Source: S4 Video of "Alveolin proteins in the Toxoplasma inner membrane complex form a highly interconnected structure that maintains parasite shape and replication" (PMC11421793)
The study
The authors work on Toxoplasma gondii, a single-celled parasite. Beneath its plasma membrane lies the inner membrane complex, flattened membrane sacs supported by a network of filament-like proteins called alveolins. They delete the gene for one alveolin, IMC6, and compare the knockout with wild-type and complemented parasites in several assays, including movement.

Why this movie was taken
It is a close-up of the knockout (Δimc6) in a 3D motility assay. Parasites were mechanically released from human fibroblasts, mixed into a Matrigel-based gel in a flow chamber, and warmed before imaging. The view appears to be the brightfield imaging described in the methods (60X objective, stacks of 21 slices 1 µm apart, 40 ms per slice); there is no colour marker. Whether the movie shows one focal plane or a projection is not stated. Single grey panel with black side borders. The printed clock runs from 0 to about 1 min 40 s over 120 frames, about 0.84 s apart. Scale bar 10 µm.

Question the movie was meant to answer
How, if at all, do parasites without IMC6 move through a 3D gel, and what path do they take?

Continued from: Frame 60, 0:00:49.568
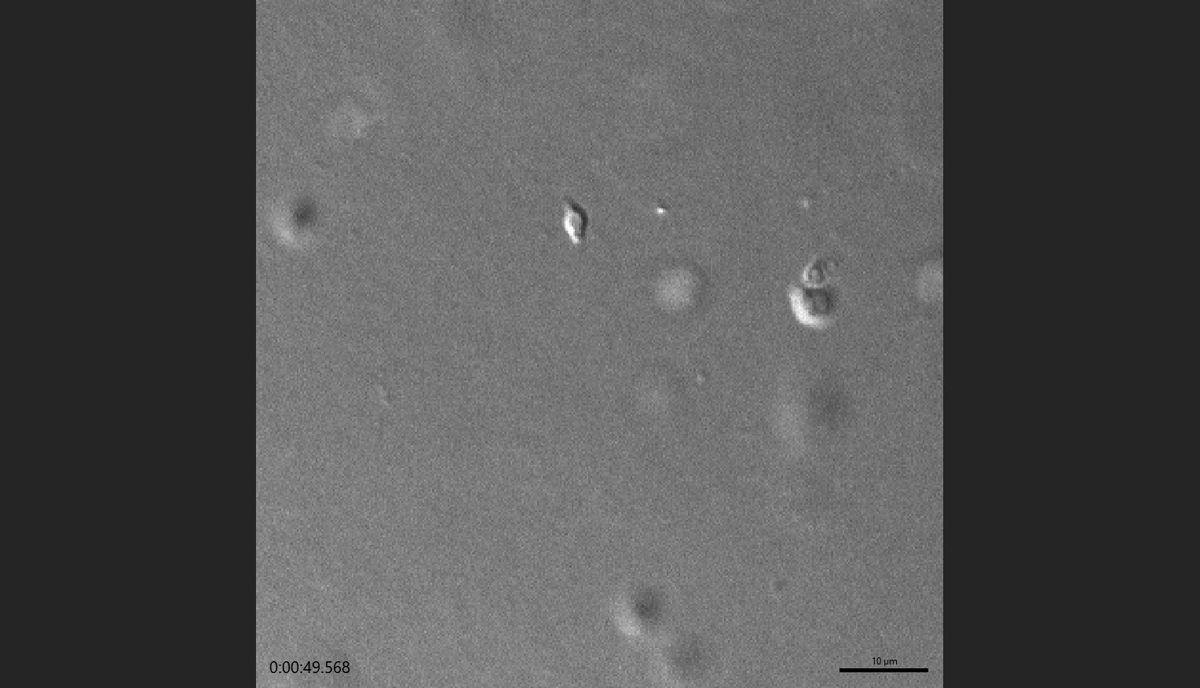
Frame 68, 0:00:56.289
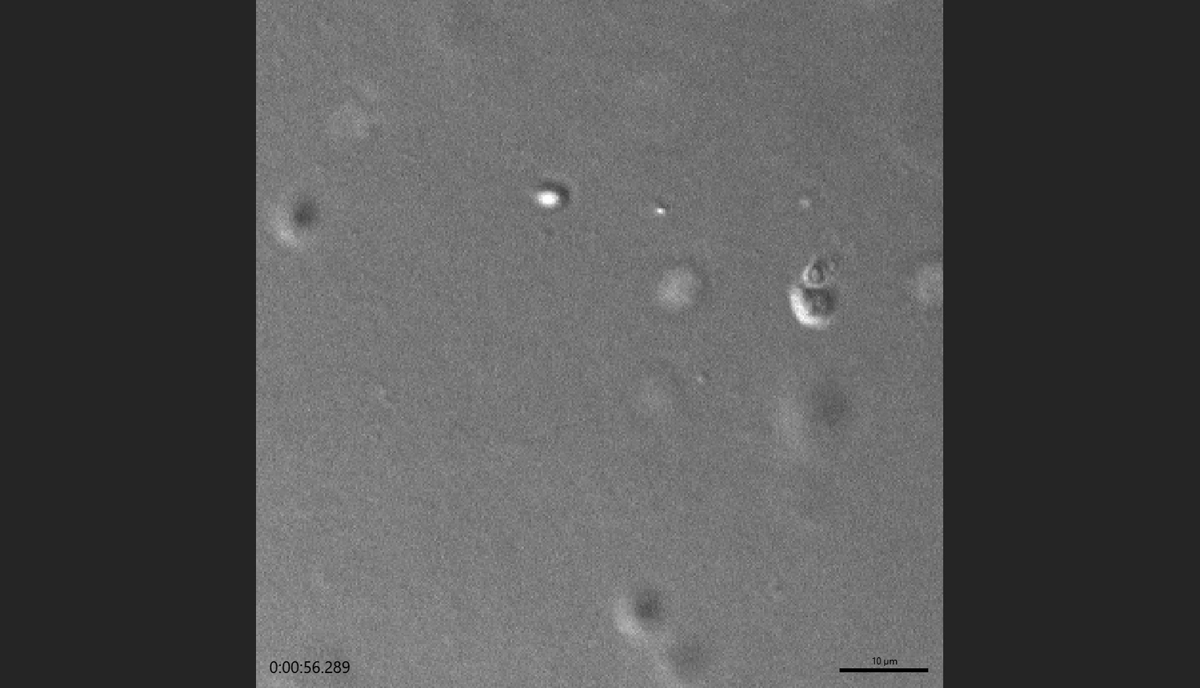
The central parasite turns sharply while gliding on, and also starts to leave the focal plane or tilt out of it. It covers about 4 µm: the last surge carries on for one frame, the cell slows to roughly 0.1–0.6 µm per second until about 52 s, then moves at 0.7–0.9 µm per second before stalling by 56 s. A slender tip leads a bulbous rear at 50–52 s and fills out by 53 s, so another squeeze has probably begun, but the later blur hides any waist. This gentler surge fits the roughly 7 s rhythm only loosely.

Over the same interval the long axis swings by 60° or more and the track bends by about 40°, in the same sense as the turn near 42 s but further. In wild-type cells, too, the path bends and twists most as the cell decelerates (PMC3906025). The outline shortens to about 4–5 µm and loses its internal detail, becoming compact and intensely refractile. Tilt in depth with defocus explains this better than true rounding.

A turn in the plane combined with a change of depth is what part of a corkscrew would look like, strengthening the case for helical steering without IMC6. Deflection by a gel obstacle remains possible. The second parasite, beyond the plump pair, is still creeping inward by a few tenths of a micron; the others stay idle.

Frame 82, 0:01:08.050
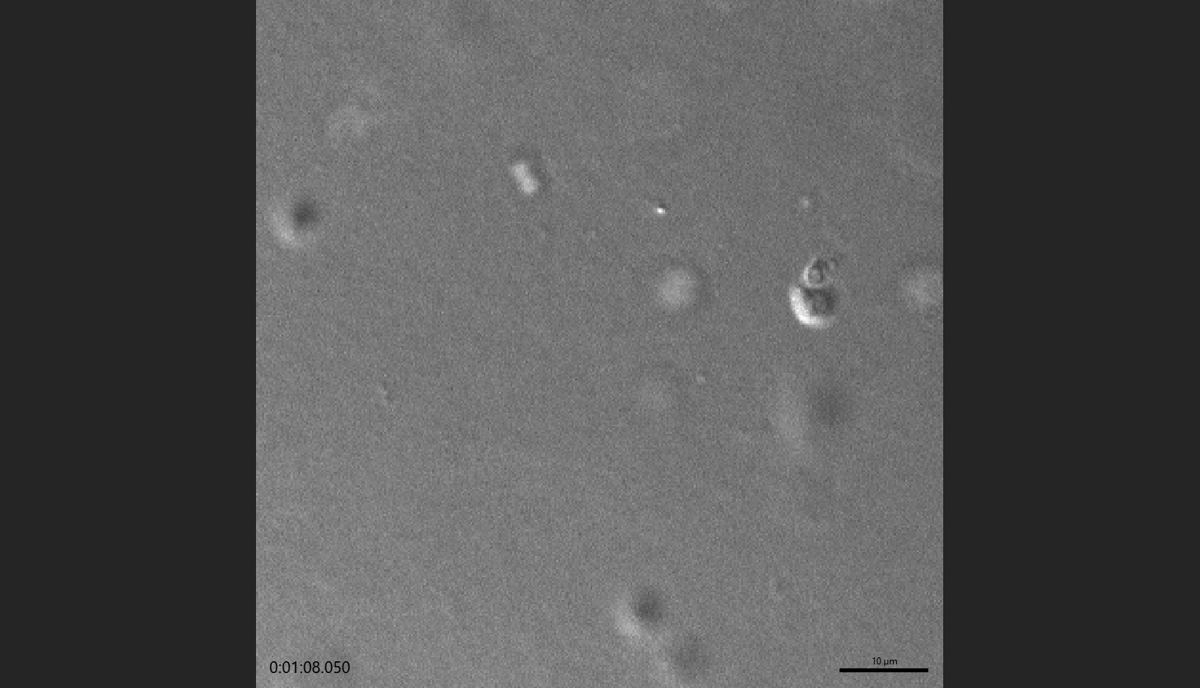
The central parasite glides on but slows, covering only about 3.4 µm in the plane in nearly 12 s. It holds roughly 0.3–0.4 µm per second with no clear surge. The 7 s rhythm is therefore not a fixed clock, although movement in depth could hide a step; transit times are just as variable in wild-type cells (PMC9839348).

The squeeze itself recurs, more slowly. From about 61 s a narrow tip emerges from the compact body and fills out while the rear shrinks, leaving two similar lobes with a waist by 68 s. The rear lobe lies near where the round body was, as if contents were being fed forward through a constriction fixed in the gel. The cell also dims and softens steadily over the same seconds, so it is probably travelling away from the focal plane as well as lengthening.

The new tip points some 50–60° off the previous axis, and the track swings by about 45°, back toward the direction held before the turn at 50–56 s. This second swing out and back, larger than the first, favours steering over a lasting deflection by an obstacle, as parts of an irregular helix would. A full corkscrew turn is still unproven. The second parasite, beyond the plump pair, edges about 0.8 µm further into view; the others stay idle.

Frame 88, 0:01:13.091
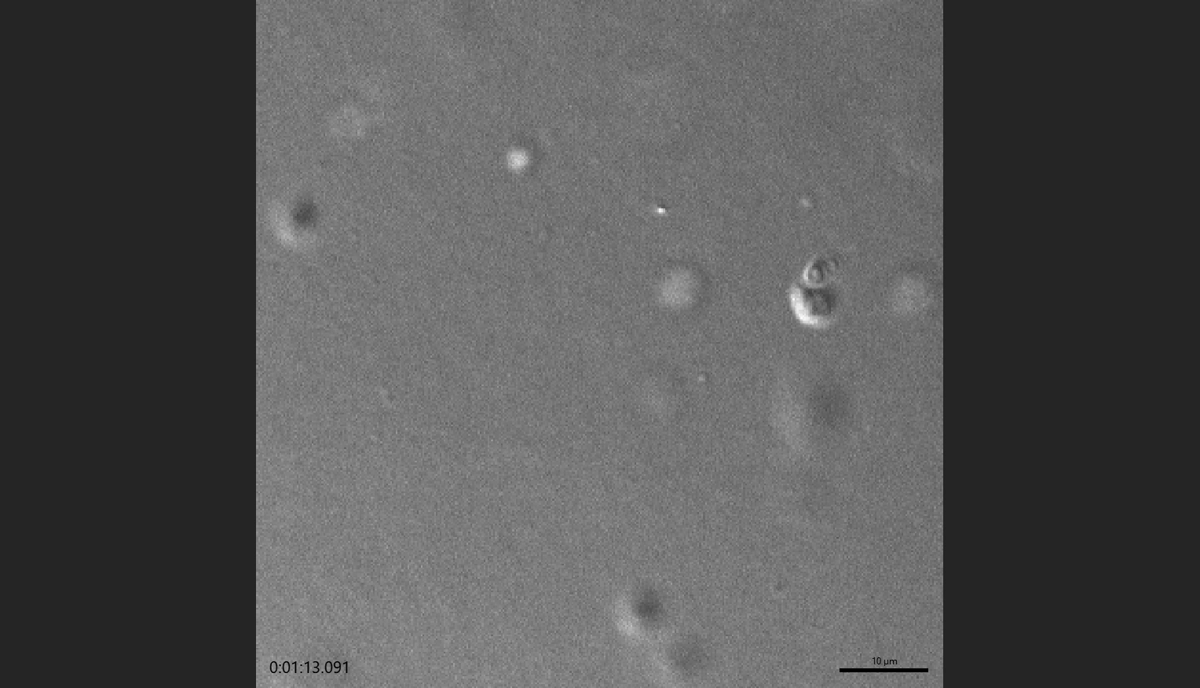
The central parasite finishes its squeeze with a brief surge, then shortens to a compact profile, probably by turning steeply along the viewing axis. It moves about 0.8 µm in the plane in the first 0.84 s as the rear lobe shrinks into a short tail behind a broad front, repeating the earlier release from a constriction. By about 70 s it is a compact spot, creeping at 0.2–0.5 µm per second and slowing.

The cell is blurred and dimmer than before, so it has probably moved away from the focal plane. Blur alone does not explain the compact shape, because the two-lobed body was still plainly elongated at similar focus a moment earlier. An end-on view fits, though a cell that has cleared the constriction and rounded up is also possible. This is the second such foreshortening, after that near 56 s; alternation between lying flat and tilting strengthens the case for a corkscrew, though the depth path is unseen.

The second parasite, beyond the plump pair, speeds up and moves inward about 1.8 µm in 5 s while its neighbours hold still, so it is gliding too. The motility is therefore not one exceptional cell.

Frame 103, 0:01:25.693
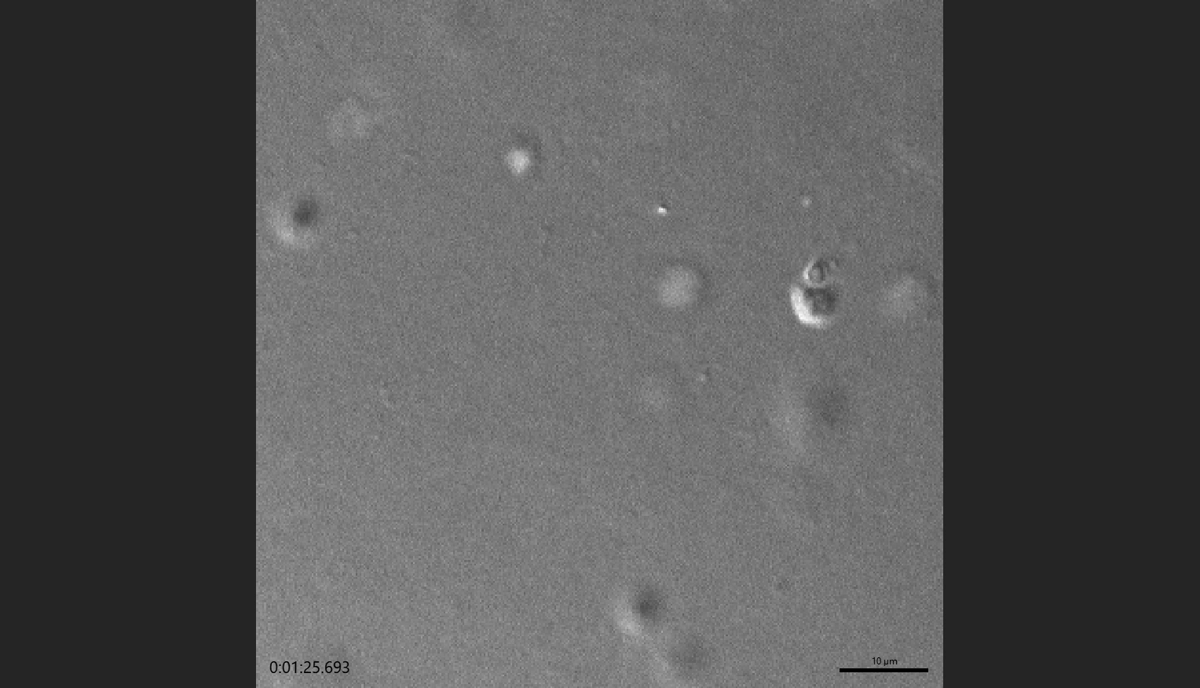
The leading parasite stops gliding. It creeps about 0.4 µm until 75 s, then its compact profile shifts no more than the jitter of the stationary cells, with no surge or new tip. Its size and focus also hardly change, so it is not simply travelling along the viewing axis: even at 0.3 µm per second it would have moved about 3 µm and should have blurred further, unless the images are projections. It has most likely paused, perhaps standing roughly end-on.

Pauses between bouts are normal in wild-type tachyzoites (PMC3906025), so this need not reflect IMC6 loss. Calcium signalling or adhesin secretion may have lapsed, or the gel may be blocking its front. The path therefore remains a series of bends and tilts, without a proven complete helical turn.

The second parasite, beyond the plump pair, moves inward about 1 µm more, half of it by 76 s and the rest slowly, so its bout is also winding down. The others stay idle.

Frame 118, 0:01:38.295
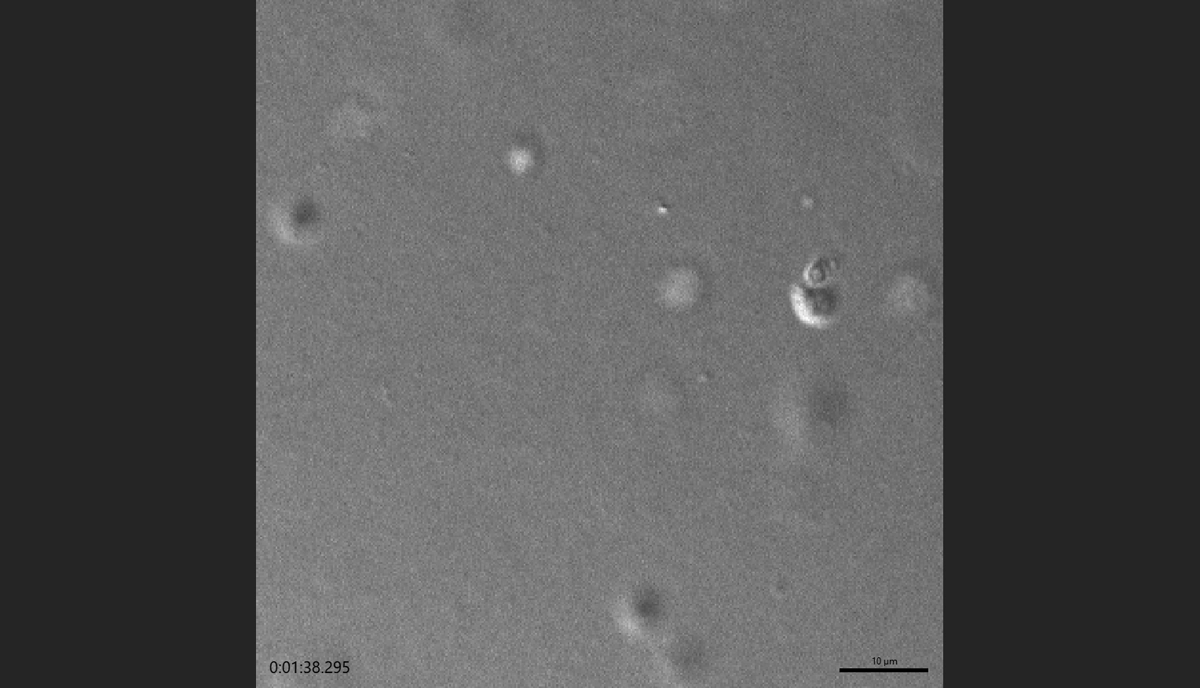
The leading parasite remains stopped: over another 12.6 s its compact, perhaps end-on profile shifts no more than its idle neighbours, with no new tip, waist or surge. The halt has now lasted about 23 s, far longer than the slow phases within each squeeze-and-surge cycle, so the whole gliding bout has probably ended. Lapsed calcium signalling, lost adhesion or a gel obstruction could each explain this, and the frames cannot separate them.

The second parasite, beyond the plump pair, slips back by about 0.6 µm by 91 s, then stays still. The stretched gel may have recoiled as its grip relaxed, though no gel marker shows this. The slip is small beside the several microns it has travelled into the field, so it still counts as a second, weaker glider.

The leading cell covered about 30 µm in the plane over about 64 s, in pulses along a bending, tilting path. The motor can therefore work without IMC6; a complete corkscrew turn, or any loss of speed relative to wild type, is not shown here.

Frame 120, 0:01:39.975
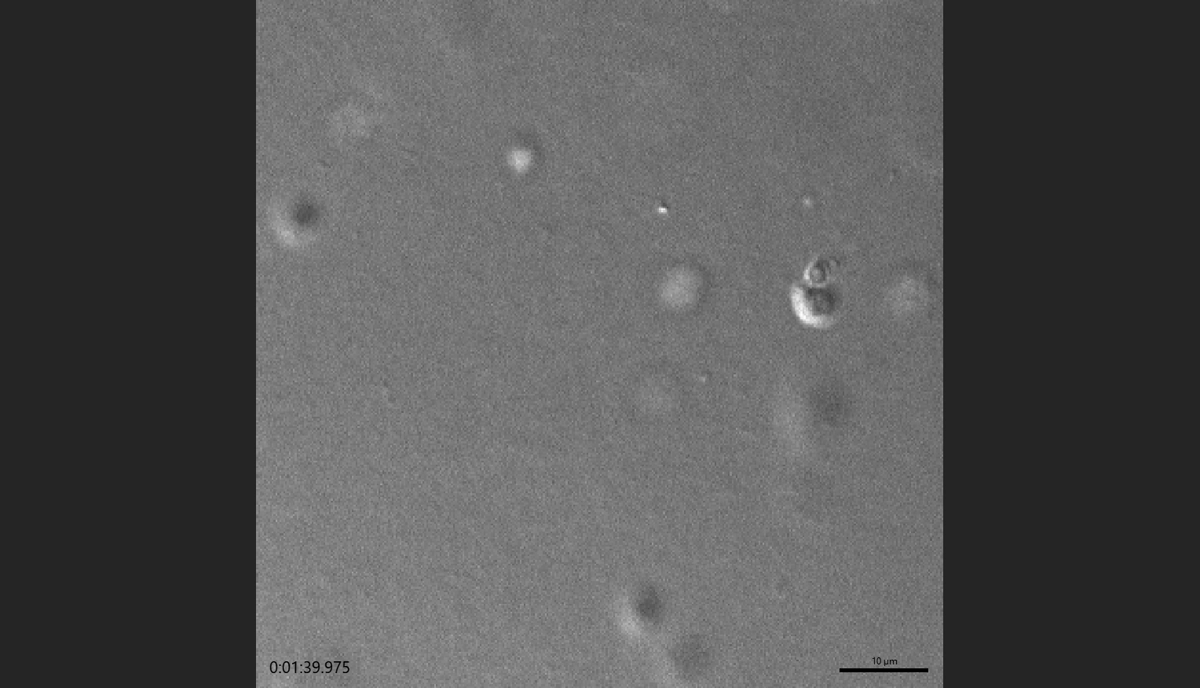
No parasite visibly moves in these last 1.7 seconds: the leading cell keeps its compact, perhaps end-on profile with no new tip or waist, and its neighbours hold position and focus. At its earlier surge speeds it would have advanced a micron or more, so the bout has not restarted before the recording ends. The interval is short compared with the halt of more than 20 s before it, so it adds little about why the cell stopped or whether it could glide again. The second glider, beyond the plump pair, also stays put, so both bouts have ended.

The surrounding gel still holds the idle cells steady, which keeps the earlier displacements convincing as self-propulsion. Whether the leading cell's bends and tilts were parts of a corkscrew would need its depth track, and whether IMC6 loss changes speed or the motile fraction needs many cells alongside wild type.

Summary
*Toxoplasma* tachyzoites glide when myosin A, anchored in the inner membrane complex, pulls actin coupled to gel-gripping adhesins rearward. Here, one parasite without IMC6 clearly did so. It stayed idle until about 11 s, then crept forward, narrow end leading, past stationary neighbours. From about 26 to 50 s it advanced in pulses roughly 7 s apart, with surges near 28, 35, 42 and 49 s, peaking near 1.8 µm per second. Each surge followed a waist, as if the body were being fed through a constriction fixed in the gel. Between 50 and 75 s it slowed, turned and left focus, with one more squeeze released near 69 s, then stopped until 1:40.

Its net displacement was about 29 µm in the plane, averaging nearly 0.5 µm per second while moving; moving wild-type cells average 0.58 in 3D (PMC3906025). It began and ended blurred but with opposite contrast, so it probably crossed the focal plane. A second parasite entered beyond the plump pair at 26–28 s, crept inward about 5 µm by 86 s, fastest near 70–75 s, slipped back slightly and stopped. Two blurred bodies also vanished at the opposite edge (7–12 s and 32–35 s), possibly parasites leaving.

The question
The movie answers this partly. It shows clearly that parasites without IMC6 can move through a 3D gel: the leading cell travels several body lengths while its neighbours stay put, and a second cell glides more weakly.

Its path is only partly resolved. In the plane the heading hardly changes for the first 12 µm or so (to about 37 s). It then swings about 25° and slightly back (42 to 49 s), then out to more than 60° and back again (50 to 70 s). These unequal swings, with tilts and changing focus, could belong to an irregular corkscrew, but no complete helical turn is shown and depth was not tracked. In the paper's wild-type close-up, by contrast, the glider's heading swings by about 60° within its first 10 µm. One cell of each cannot show whether speed, motile fraction or path is altered.

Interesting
1. The glider repeatedly narrowed, fed its bulk through a nearly fixed waist, then surged. Wild-type cells do this too: they pass through a stationary ring of attachment in about 7 s on average and speed up past the midpoint (PMC9839348). The ring cycle thus probably survives IMC6 loss. I am confident of the pulses, moderately of the ring, which is unlabelled. Compare genotypes using traction mapping and surface markers.

2. The glider's blur reversed contrast between start and end, suggesting sustained travel in depth, so in-plane speeds are underestimates. Moderate confidence, because defocus and tilt are mixed. Reconstruct 3D tracks from the z-stacks and measure helix pitch, radius and handedness.

3. The sharply focused glider was a stubby teardrop about 5–6 µm long, while the wild-type glider, measured the same way, was a crescent of about 8–9 µm lying flat. A short, round body could weaken the steering: knockout of another cortical protein, PHIL1, gives shorter, wider parasites that move more slowly in 3D (PMC3906025). Low confidence from single cells. Score 3D shape against speed, curvature and motile fraction in all three strains, with a viability dye and a calcium reporter for the cells that never move.

